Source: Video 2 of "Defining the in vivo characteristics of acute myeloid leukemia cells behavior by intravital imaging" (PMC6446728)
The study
The authors use intravital microscopy of skull (calvarium) bone marrow in living mice to follow acute myeloid leukemia (AML) cells, with Notch1-driven T-cell acute lymphoblastic leukemia (T-ALL) as comparison. They test chemotherapy and AMD3100, a drug that blocks the chemokine receptor CXCR4.

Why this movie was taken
It is the T-ALL part of the single-cell tracking. Red: T-ALL cells; green: Flk1-GFP+ endothelial cells; blue: Cy5-labelled dextran inside blood vessels. The first blue frame is copied throughout to correct for bleaching, so blue carries no time information. Maximum projections of 3D stacks, one every 3 min, for 90 min before and 180 min after AMD3100, played at 10 frames per second. Title cards separate sections: first early (seeding) disease without chemotherapy, then cells surviving dexamethasone, vincristine and L-asparaginase. Scale not given.

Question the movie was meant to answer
How do individual T-ALL cells in the marrow behave before and after AMD3100, in untreated and in chemotherapy-treated mice?

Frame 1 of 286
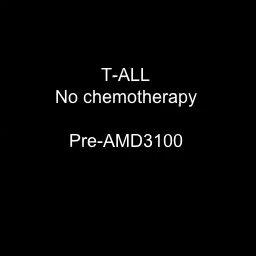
The system is the marrow inside a living mouse's skull, newly seeded by Notch1-driven T-ALL cells. Flk1-GFP marks the endothelium that lines the marrow vessels, and Cy5-dextran fills their lumen, so each leukemia cell can be placed against the vessel walls around it. In normal marrow, perivascular stromal cells and endothelium make CXCL12. Its receptor CXCR4, carried by blood progenitors and lymphocytes, signals through Gαi to promote integrin adhesion and directed crawling, which helps hold cells in the tissue. In other studies T-ALL cells also depend on CXCR4 to persist in marrow, and they crawl actively without settling into one fixed niche.

AMD3100 occupies CXCR4 and blocks CXCL12 signalling. If that signal drives migration, the cells should slow or lose direction; if it mainly retains them, they may detach and enter the blood. If adhesion and motility have other inputs, crawling could continue. Comparing untreated cells with chemotherapy survivors asks whether survivors differ in motility or in their dependence on CXCR4.

The title card sets the starting state as untreated T-ALL before AMD3100, with CXCR4 free to signal. No cells are visible yet, so their baseline behaviour is still to be seen.

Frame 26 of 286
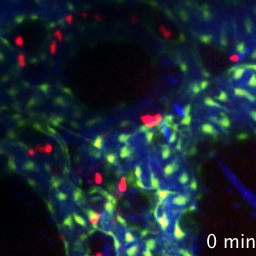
At the start of the baseline recording, T-ALL cells have seeded this marrow sparsely, as roughly fifteen single cells and small groups scattered through the field rather than one expanding colony. This fits early disease, after the cells have arrived but before they fill the space. They show no single preferred site: some lie beside Flk1-GFP+ endothelium, including a compact group at a vessel margin, while others sit in areas with little dextran, probably marrow between vessels or near bone. Because the stack is projected, overlap with a vessel cannot prove contact or show whether a cell is inside it.

The endothelium forms a dense, dextran-filled network, probably sinusoids, with bright cell bodies and thin walls around broad lumens. Sinusoids give leukemia cells entry and exit routes, and CXCL12 is probably available nearby. Several T-ALL cells are elongated, and one tapers at one end, suggesting crawling polarity or squeezing through tight spaces, but one time point cannot show movement.

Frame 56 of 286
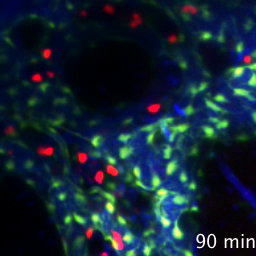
With CXCR4 still free to signal, the T-ALL cells explore the marrow rather than holding fixed niches. Over 90 min most change position, some by several cell lengths, with an average step of about a third of a cell diameter every 3 min, while the endothelial cell bodies stay in place, so tissue drift cannot explain it. Movement over minutes, with changing shapes, fits active crawling, probably by actomyosin-driven squeezing; free cells in flowing blood would cross the field in seconds.

The crawling is uneven. The tapered cell rounds up and barely moves for about an hour, then elongates and shifts. The compact group at the vessel margin comes apart into two cells at 18 min. One crawls into the nearby pocket between vessels and is beside a cell already there by 24 min. The other edges back and forth along the endothelium, rounds up, lingers, then moves off after 60 min. Vessel and cell contacts therefore look transient here; the split is probably two touching cells parting, though a late division cannot be excluded.

Cell number stays roughly similar, with no clear expansion or mass exit, and motility holds steady throughout. CXCL12 may support this motility, but baseline alone cannot show that.

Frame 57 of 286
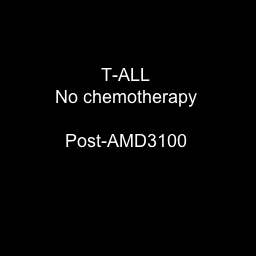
The untreated marrow now passes from CXCR4 free to signal to CXCR4 blocked, because the title card marks the start of the post-AMD3100 recording. No cells are visible, so their response is still unknown. The last baseline view left about eighteen T-ALL cells or small clusters in the tissue, some rounded, some elongated and a few overlapping endothelium.

AMD3100 is a small, reversible antagonist that binds within CXCR4. In other mouse studies it moves blood progenitors into the circulation within about an hour, so 180 min should be long enough to catch rapid detachment. Lost retention should appear as cells disappearing, especially near vessels, without matching arrivals; lost motility should appear as shorter paths among cells that stay.

Single disappearances will be ambiguous, since crawling cells also leave the imaged volume. The drug reaches normal marrow cells too, so any change could be partly indirect.

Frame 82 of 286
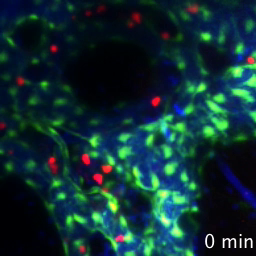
At the first post-AMD3100 time point, the T-ALL cells are still in the marrow: about twenty single cells and small groups are visible, close to the eighteen or so at the end of baseline. CXCR4 blockade has therefore caused no abrupt mass exit by the start of this recording. How long the drug had already acted is unknown, since 0 min may mark the first image rather than the injection.

The cells still occupy varied sites. Several compact cells lie close together in a dextran-poor pocket bordered by Flk1-GFP+ endothelium, probably marrow tissue between vessels, while others are scattered singly or overlap vessel walls. Most are rounded or only slightly elongated, but a single time point cannot separate reduced crawling from the pauses seen before treatment.

If CXCR4 were their main anchor, this population should thin over the coming hours; if adhesion has other supports, such as integrins, most cells should stay.

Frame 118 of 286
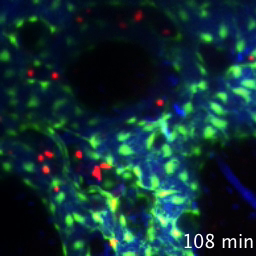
With CXCR4 blocked, the untreated T-ALL cells slow sharply but mostly stay in the marrow. Their average step falls from about a third of a cell diameter every 3 min at baseline to about a seventh, and over half an hour a typical cell now shifts by only about a third of its diameter. Motility was steady through baseline, so this is not a gradual decline; it fits loss of a CXCL12-CXCR4 drive to crawling, as in other work where T-ALL cells need surface CXCR4 to migrate (PMC9019215). Without a vehicle control, injection or handling could still contribute.

The arrest is incomplete. One cell stays put for about 54 min, then crawls roughly three cell diameters by 72 min. In the pocket between vessels, cells mostly reshape in place: one extends and retracts a protrusion, while another narrows in the middle against endothelium at 72 min, then shortens without visibly crossing. Actomyosin therefore still works; what falls is sustained displacement.

Retention weakens little: about twenty cells or small groups become about fifteen by 108 min. Some at the field edge may simply have left view, while a third cell appears beside the pair next to a slender vessel and a small one below it. The cell beside the large dextran-free region stays nearly still but grows smaller and dimmer, through depth change, label fading or early death.

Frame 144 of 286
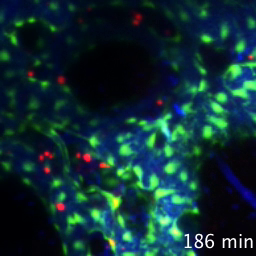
Three hours into the post-AMD3100 recording, most T-ALL cells remain in the marrow but still crawl little, so the slowing persists. The average step is about a tenth of a cell diameter every 3 min, against a third before the drug. Strong CXCR4 signalling thus seems to matter more for sustained movement than for holding these cells here, assuming the block lasted. About thirteen cells or small groups are left, a slow thinning rather than an emptying.

The clear exception is the large cell in the pocket between vessels. It extends and reshapes a tail with little displacement until 159 min, stretches out at 162 min, and by 168 min lies about two diameters away. This is a burst of probably actomyosin-driven crawling, so the motor is intact. Its neighbour against the endothelium stays anchored.

Near the slender vessel, one elongated cell resolves into two small bodies: division, two overlapping cells separating, or fragmentation are all possible. The small cell below them is gone by 120 min, while a bright round cell appears farther down by 186 min, matching entry from another depth or rapid migration. Several stationary cells keep getting smaller and dimmer while the large mover keeps its size and brightness until it relocates, so uniform label fading is not the whole story; sinking in depth or early death could add to it.

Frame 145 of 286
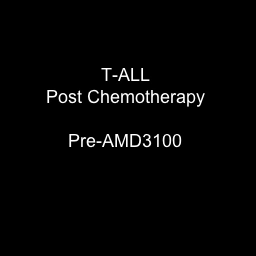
The system switches to T-ALL cells that have survived chemotherapy, imaged before AMD3100, so CXCR4 is again free to signal. The title card shows no cells, and this is probably a different mouse, so differences in cell number or vessel layout from the untreated marrow cannot be read as one tissue changing over time.

The three drugs kill by different routes. Dexamethasone drives lymphoid apoptosis through the glucocorticoid receptor, vincristine blocks microtubule assembly and so mitosis, and L-asparaginase starves cells of asparagine. Survivors could be intrinsically resistant, slowly cycling or locally protected by stroma. Protection by a fixed niche predicts still cells clustered at particular sites; intrinsic resistance allows scattered, crawling cells. In earlier intravital work on T-ALL, survivors stayed highly motile, favouring the second idea.

Chemotherapy can also damage endothelium and CXCL12-producing stroma, so altered behaviour could reflect the tissue as well as the leukemia cells.

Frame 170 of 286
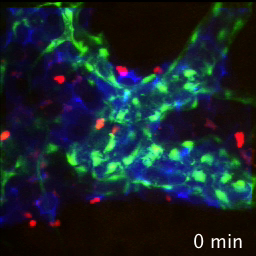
The T-ALL cells that survived chemotherapy are scattered through this marrow rather than sheltering together at one site. About a dozen distinct cells or pairs are visible, mostly compact or slightly elongated. Two lie near the Flk1-GFP+ endothelium at the centre, others sit in tissue between vessels, and several line the edges of large areas without endothelium or dextran, probably bone. Position near bone could suggest endosteal protection, but no site holds most survivors, which fits intrinsic resistance somewhat better than one shared niche. Whether they are anchored or crawling needs time.

Dimmer, smaller T-ALL-label signals could be deeper cells, fragments of killed cells or debris inside phagocytes.

The endothelium persists as broad, branching vessels with prominent cell bodies, so the treatment has not erased the vasculature here. Hazy dextran beyond the clear vessel outlines may reflect leakage or vessels at other depths; the copied dextran image cannot distinguish them.

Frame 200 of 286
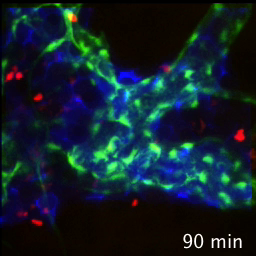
The chemotherapy survivors crawl vigorously through the marrow with CXCR4 free to signal, which argues against protection by anchorage in a fixed niche. Their average step is at least half a cell diameter every 3 min, faster than in the untreated marrow, although that is one field each. The clearest example lingers beside central Flk1-GFP+ endothelium for more than 30 min. It leaves at about 42 min, and within roughly 10 min a similar cell, probably the same one, lies about six diameters into the tissue, where it then barely shifts until 75 min. Such pausing and bursting fits amoeboid, actomyosin-driven crawling.

Other cells change sites too. Three gather loosely near the field edge by 60 min, through convergence or perhaps division, and cells come and go along the probable bone margin, so endosteal contact also looks temporary. The large cell in the dextran-poor pocket seems stationary at the endpoints but shifts, and is absent at 45 min, probably just outside the field edge.

About ten cells remain. Several dim signals barely move, favouring debris or engulfed remnants over crawling cells.

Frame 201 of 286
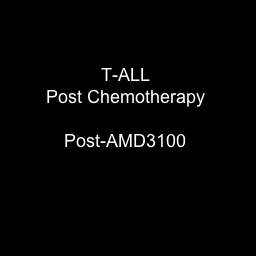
The chemotherapy survivors now pass from CXCR4 free to signal to CXCR4 blocked, but the title card shows no cells, so their response is still to be seen. The last baseline view left about a dozen bright T-ALL cells in varied places: a trio near the field edge, one cell overlapping a Flk1-GFP+ vessel, others in tissue between vessels or along probable bone margins.

Survivors could depend on CXCR4 differently from untreated cells. In other work, glucocorticoids raise CXCR4 on T cells, and cytotoxic injury can alter CXCL12 supply in marrow. If treatment selected or induced stronger CXCR4 dependence, blockade should thin these cells or shorten their paths more than in the untreated marrow. If their crawling and retention rest on other inputs, such as integrins or other chemokine receptors, they should persist and keep moving. With so few cells, one or two losses will mean little.

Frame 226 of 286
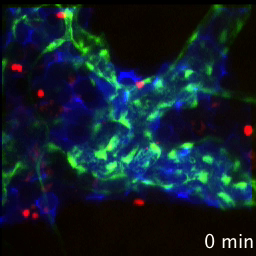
Early in the post-AMD3100 recording, chemotherapy survivors are still in the marrow, so CXCR4 blockade has not emptied it. Eight or nine bright T-ALL cells are visible, against about a dozen at the end of baseline. That small drop could mean some cells entered blood, but crawling out of the imaged volume during the gap between recordings would look the same.

The remaining cells still occupy mixed sites: two overlap or touch Flk1-GFP+ endothelium, one lies along a probable bone margin, and others, including a two-lobed body and a close pair, sit in tissue between vessels. No single niche is holding the cells that stay. Most are compact, but only movement can show whether they are arrested or pausing.

Dim, granular T-ALL-label signals persist, one of them ring-like in the dextran-poor pocket. This fits debris held inside phagocytes, probably macrophages clearing chemotherapy-killed cells, though no macrophage marker confirms it.

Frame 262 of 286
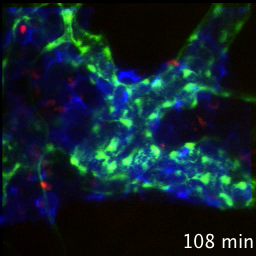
CXCR4 blockade first brings the chemotherapy survivors almost to a standstill, then their numbers fall as they begin to move again. For about the first 36 min most of the eight or so bright cells round up and hold their places, with a typical step under a tenth of a cell diameter every 3 min, against half a diameter or more before the drug. From about 40 min they shift and disappear one after another, leaving two or three by 66 min and at 108 min. Loss of CXCL12-driven crawling fits the arrest; the later movement suggests other inputs take over or the reversible block weakens.

Some losses may be entry into blood. The cell along the probable bone margin reaches the vessel edge by 12 min, waits until 54 min, lies across the endothelial band over dextran at 57 and 60 min, and is gone at 63 min. That is what crossing into the lumen and being carried off would look like, although the projection cannot prove it. Another cell appears over the central vessel only at 84 min, perhaps passing in blood. Others at the field edge probably crawl out of view.

One cell moves from the margin of the branching vessel across it at 24-33 min, returns dimmer, and creeps along the margin; it is not swept away, so it is probably outside or stuck to the wall. Dim T-ALL-label remnants persist, so general signal loss is unlikely. With so few cells, ordinary turnover could explain part of the thinning.

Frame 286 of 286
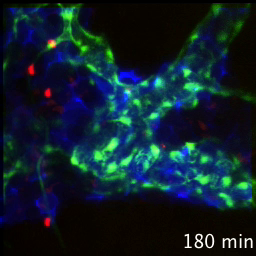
The remaining or newly arrived chemotherapy survivors now crawl fast again, so the early arrest under AMD3100 was temporary in this field. Bright cells fall to about one or two near 132 min, then recover to four by 180 min, plus a fainter one along the central vessel. The partial return shows that cells still enter this view, by crawling in from outside or other depths or perhaps from blood.

A cell on the slender vessel at 108 min moves rapidly up along it and reaches the field edge by about 126 min. From 138 min, bright cells appear one after another in the tissue between vessels, with steps approaching a full cell diameter every 3 min, as fast as before the drug, though identities are often insecure. One overlaps the branching Flk1-GFP+ endothelium at 180 min. Another lingers on the central endothelium from about 144 to 168 min, showing that pausing also persists. The dim remnants stay nearby throughout, consistent with engulfed debris.

Recovered crawling could mean that AMD3100 is wearing off, or that integrins and other chemokine receptors take over; it could also be that a different, unblocked set of cells is now in view. The movie does not report receptor occupancy, so these cannot be separated.

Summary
Notch1-driven T-ALL cells seed this skull marrow as scattered, crawling cells that use no fixed niche. CXCL12 made by stroma and endothelium can signal through CXCR4 to guide and retain such cells; AMD3100 blocks that input.

In untreated marrow, about 15 to 18 cells or small groups alternate pauses with bursts of movement over 90 min, stepping about a third of a cell diameter every 3 min while the Flk1-GFP+ endothelium stays in place. After AMD3100 they slow to about a seventh, then a tenth, of a diameter and stay slow for three hours. Most remain, with a modest thinning from about twenty to about thirteen. They still extend protrusions and occasionally relocate.

In chemotherapy-treated marrow, probably another mouse, about a dozen survivors crawl faster, at least half a diameter every 3 min, leaving vessels and probable bone margins. After AMD3100, eight or so nearly stop for about 36 min. They then move and disappear, down to two or three by 66 min and one or two near 132 min. Fast crawling returns, with four bright cells plus a fainter one by 180 min. Dim remnants barely move.

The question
The movie answers in good part. T-ALL cells crawl between varied sites before AMD3100, both untreated (frames 26–56) and after chemotherapy (frames 170–200). Blocking CXCR4 slows them: lastingly in the untreated marrow (frames 82–144), and strongly but briefly among survivors (frames 226–238, with fast crawling again by frame 274). This agrees with other work in which T-ALL cells need surface CXCR4 to migrate (PMC9019215).

Retention is less certain. Untreated cells mostly stay; survivors thin after the arrest and only partly recover. Few cells, exchange with unseen depths, one field per condition and no vehicle control prevent a firm conclusion, and nothing shown confirms receptor blockade.

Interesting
Survivors stop soon after AMD3100, then crawl as fast as before, while untreated cells stay slow. The drug may wear off, other receptors may compensate, or new cells may have replaced the arrested ones. I am confident in the arrest, but not in its cause or in the difference between conditions. Longer three-dimensional tracking with repeat dosing, vehicle controls and measured receptor occupancy would separate these.

One survivor waits at a vessel edge for about 40 min, then lies across the endothelium over dextran for two frames and vanishes. I favour entry into blood, with moderate confidence; sinking out of the imaged depth is the rival. Faster full-depth stacks with timed blood counts of T-ALL cells would test it.

After AMD3100, several still untreated cells grow smaller and dimmer while a mover keeps its size. Early death is possible, as the authors label dying T-ALL cells in another movie of this study; depth change and label fading are alternatives. After chemotherapy, dim, granular remnants hardly move and could be killed cells inside macrophages. A caspase or annexin V reporter with labelled macrophages would test both.

